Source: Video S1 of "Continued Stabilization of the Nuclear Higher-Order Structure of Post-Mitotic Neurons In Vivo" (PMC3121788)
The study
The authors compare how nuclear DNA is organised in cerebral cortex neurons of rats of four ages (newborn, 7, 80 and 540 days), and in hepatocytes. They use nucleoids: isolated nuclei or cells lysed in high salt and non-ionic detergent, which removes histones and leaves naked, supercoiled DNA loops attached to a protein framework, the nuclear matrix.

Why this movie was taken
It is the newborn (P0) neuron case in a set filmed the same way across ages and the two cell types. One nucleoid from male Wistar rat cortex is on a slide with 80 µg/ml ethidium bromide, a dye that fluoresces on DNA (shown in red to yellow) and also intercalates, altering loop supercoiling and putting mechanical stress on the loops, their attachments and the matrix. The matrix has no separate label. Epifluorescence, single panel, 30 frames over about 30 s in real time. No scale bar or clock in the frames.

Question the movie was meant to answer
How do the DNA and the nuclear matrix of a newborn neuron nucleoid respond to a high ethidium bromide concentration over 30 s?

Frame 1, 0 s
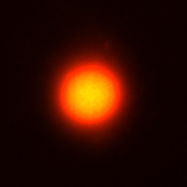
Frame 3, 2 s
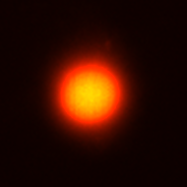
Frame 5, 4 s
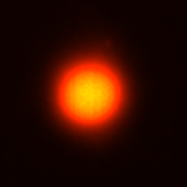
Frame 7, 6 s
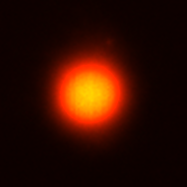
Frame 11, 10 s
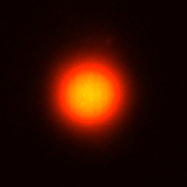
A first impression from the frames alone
A newborn neuron nucleoid stays in one round, cohesive body for 30 s under an ethidium dose that disperses a newborn hepatocyte nucleoid. Seen: the dense DNA keeps one round outline, one central peak and a continuous boundary, with no jet, fragment or collapse. The companion newborn hepatocyte nucleoid, as described in the earlier notes, dissolves into a cloud within about 15 s. Known: intercalating ethidium loads loops, anchors and matrix, and newborn hepatocyte matrix can break. Inference: the neuron's cohesion is probably already in place at birth, perhaps because the cell has left the cell cycle and has more or stronger loop anchors. This would separate cell type from age as the source of matrix stability. Remaining entangled DNA could also keep the body round without a strong matrix.

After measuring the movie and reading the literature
Newborn neuron nuclear remnant holds together under DNA-unwinding dye
Stripped of its histones and exposed to a dye that unwinds DNA, one filmed newborn rat neuron nucleus stays a single round body for 30 seconds while one filmed newborn liver-cell nucleus swells into a pale cloud, which is the contrast the source paper already reports.

A nucleoid is a nucleus stripped of histones, leaving supercoiled DNA loops on a protein framework, the matrix. Ethidium unwinds the loops and loads the framework. The needed tests come first: a matrix label in ethidium, rupture counts, matched preparation and light, and cycling progenitors. None can be run from these movies, so the cause is untested.

What is seen is one newborn (P0) neuron nucleoid of one filmed staying a single round body for 30 s: eccentricity about 0.2, solidity about 0.98, no repeated frames, under 1 px drift. It is not static. Half-maximum area rises 11% by frame 11 and slips back, the edge softens by about a fifth, and peak signal falls 7%, probably bleaching. One P0 hepatocyte nucleoid of one filmed spreads 2.7-fold and loses its dense core, so the measure does detect core loss. It would miss small fragments: the satellite pieces of the P7 hepatocyte are seen only by eye.

All three neuron nucleoids examined (P0, P7, P80) stay round. Halo growth during filming appears only in the P0 one; P7 hardly changes and P80 shrinks or dims by about a quarter. The P80 hepatocyte keeps a round core in a widening halo. The two P540 movies were not opened.

The first reader inferred that cohesion is in place at birth, through cell-cycle exit or stronger anchoring. This is the paper's own argument. It says neuronal nucleoids of all ages keep an undisturbed matrix while P0 and P7 hepatocyte nucleoids are destroyed, shows P0 at 0 and 30 s, reports halo radius with n=50, and models P0 hepatocyte and neuron loops together. A 2009 review by the same group already described the hepatocyte half.

Short loops on a well-anchored matrix remain the best explanation, about 55%. Three rivals survive. The two cell types were prepared differently, though the P80 hepatocyte survives its protocol. The films start at different stages, and ethidium under light breaks DNA and makes halos decay; that study also argued that halo stability does not follow proliferation rate directly. Finally, the hepatocyte DNA cloud stays continuous after its core is lost, so a round DNA outline alone is weak evidence for an intact matrix.

Verdict: the observation is real in these single nucleoids and is the published result of this movie. Nothing biological is left as new; the cell-cycle cause is untested. Low interest.

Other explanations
1) Different preparation, about 22% as main cause. P0 neuron nucleoids come from nuclei spun at 49,000 g in sucrose with PMSF and Mg, lysed 10 min; hepatocyte nucleoids come from collagenase-treated whole cells, lysed 20 min, no PMSF listed. For: extraction selectively loses glial nucleoids. Against: the P80 hepatocyte, by the same listed protocol, keeps its core (1 of 1). Untested directly.
2) Different stage at first frame, or light dose, about 13%. For: the neuron has a halo in frame 1, the P0 hepatocyte almost none; ethidium with 546 nm light breaks DNA and makes halos decay, and bright cores withstand more. Against: the paper reports small P0 neuron halos in 50 nucleoids. Untested: no clock or exposure is given.
3) Entangled or gelled DNA holds the body round without an intact matrix, about 10%. For: the P0 hepatocyte DNA cloud also stays continuous after its core is lost, so a round outline is weak evidence for a matrix. Against: a dense core and a separate halo are seen in the P80 hepatocyte. Untested.
4) Drift, fragmentation below threshold, repeated frames: came out negative. Slow bleaching or dye-background change is likely (peak -7%) but does not explain a stable outline. Focus was judged only from edge sharpness, not independently tested.

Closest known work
Nearest, opened: PMC3121788 itself: same movie, same neuron/hepatocyte contrast, same interpretation. Nothing is left as new except our pixel measurements and caveats.
PMC2806039 (opened): P0 hepatocyte matrix disintegrates, P7 fractures, P80 and P540 stay intact under ethidium; same hepatocyte side, no neuron halo assay in the passages read.
PMC5526987 (opened): 60 s time-lapses of ethidium halos in human cell lines; halos less stable after transformation, decay driven by light-induced DNA breaks, stability argued not to be directly related to proliferation rate. Different cells; a caution against the cell-cycle reading.
PMC3037911 (search result only, not opened): hepatocyte DNA loops during regeneration. The authors' earlier neuron versus old hepatocyte paper (ref. 21) was not opened.

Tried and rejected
Repeated or spliced frames (none). Drift (outline centre moves less than 1 px). Hidden fragmentation at two thresholds (one object). The a check measurement of hepatocyte first frames was corrupted by the white scale-bar inset and was redone with it masked. Printouts of checks were cut off before the end of the P80 hepatocyte movie; its end state comes from checks (faint area 9177 to 12745 px, bright-core area 3073 to 2158 px, frames 2 to 20). Against a simple reading: in the P7 hepatocyte the half-maximum object keeps solidity about 0.98, so my shape measure does not detect its small satellite pieces; those are seen only by eye. The measure does detect core loss (P0 hepatocyte), but would miss small faint fragments. Searches for a separate report of progenitor or embryonic neuron nucleoids found none; absence from these searches is weak evidence.

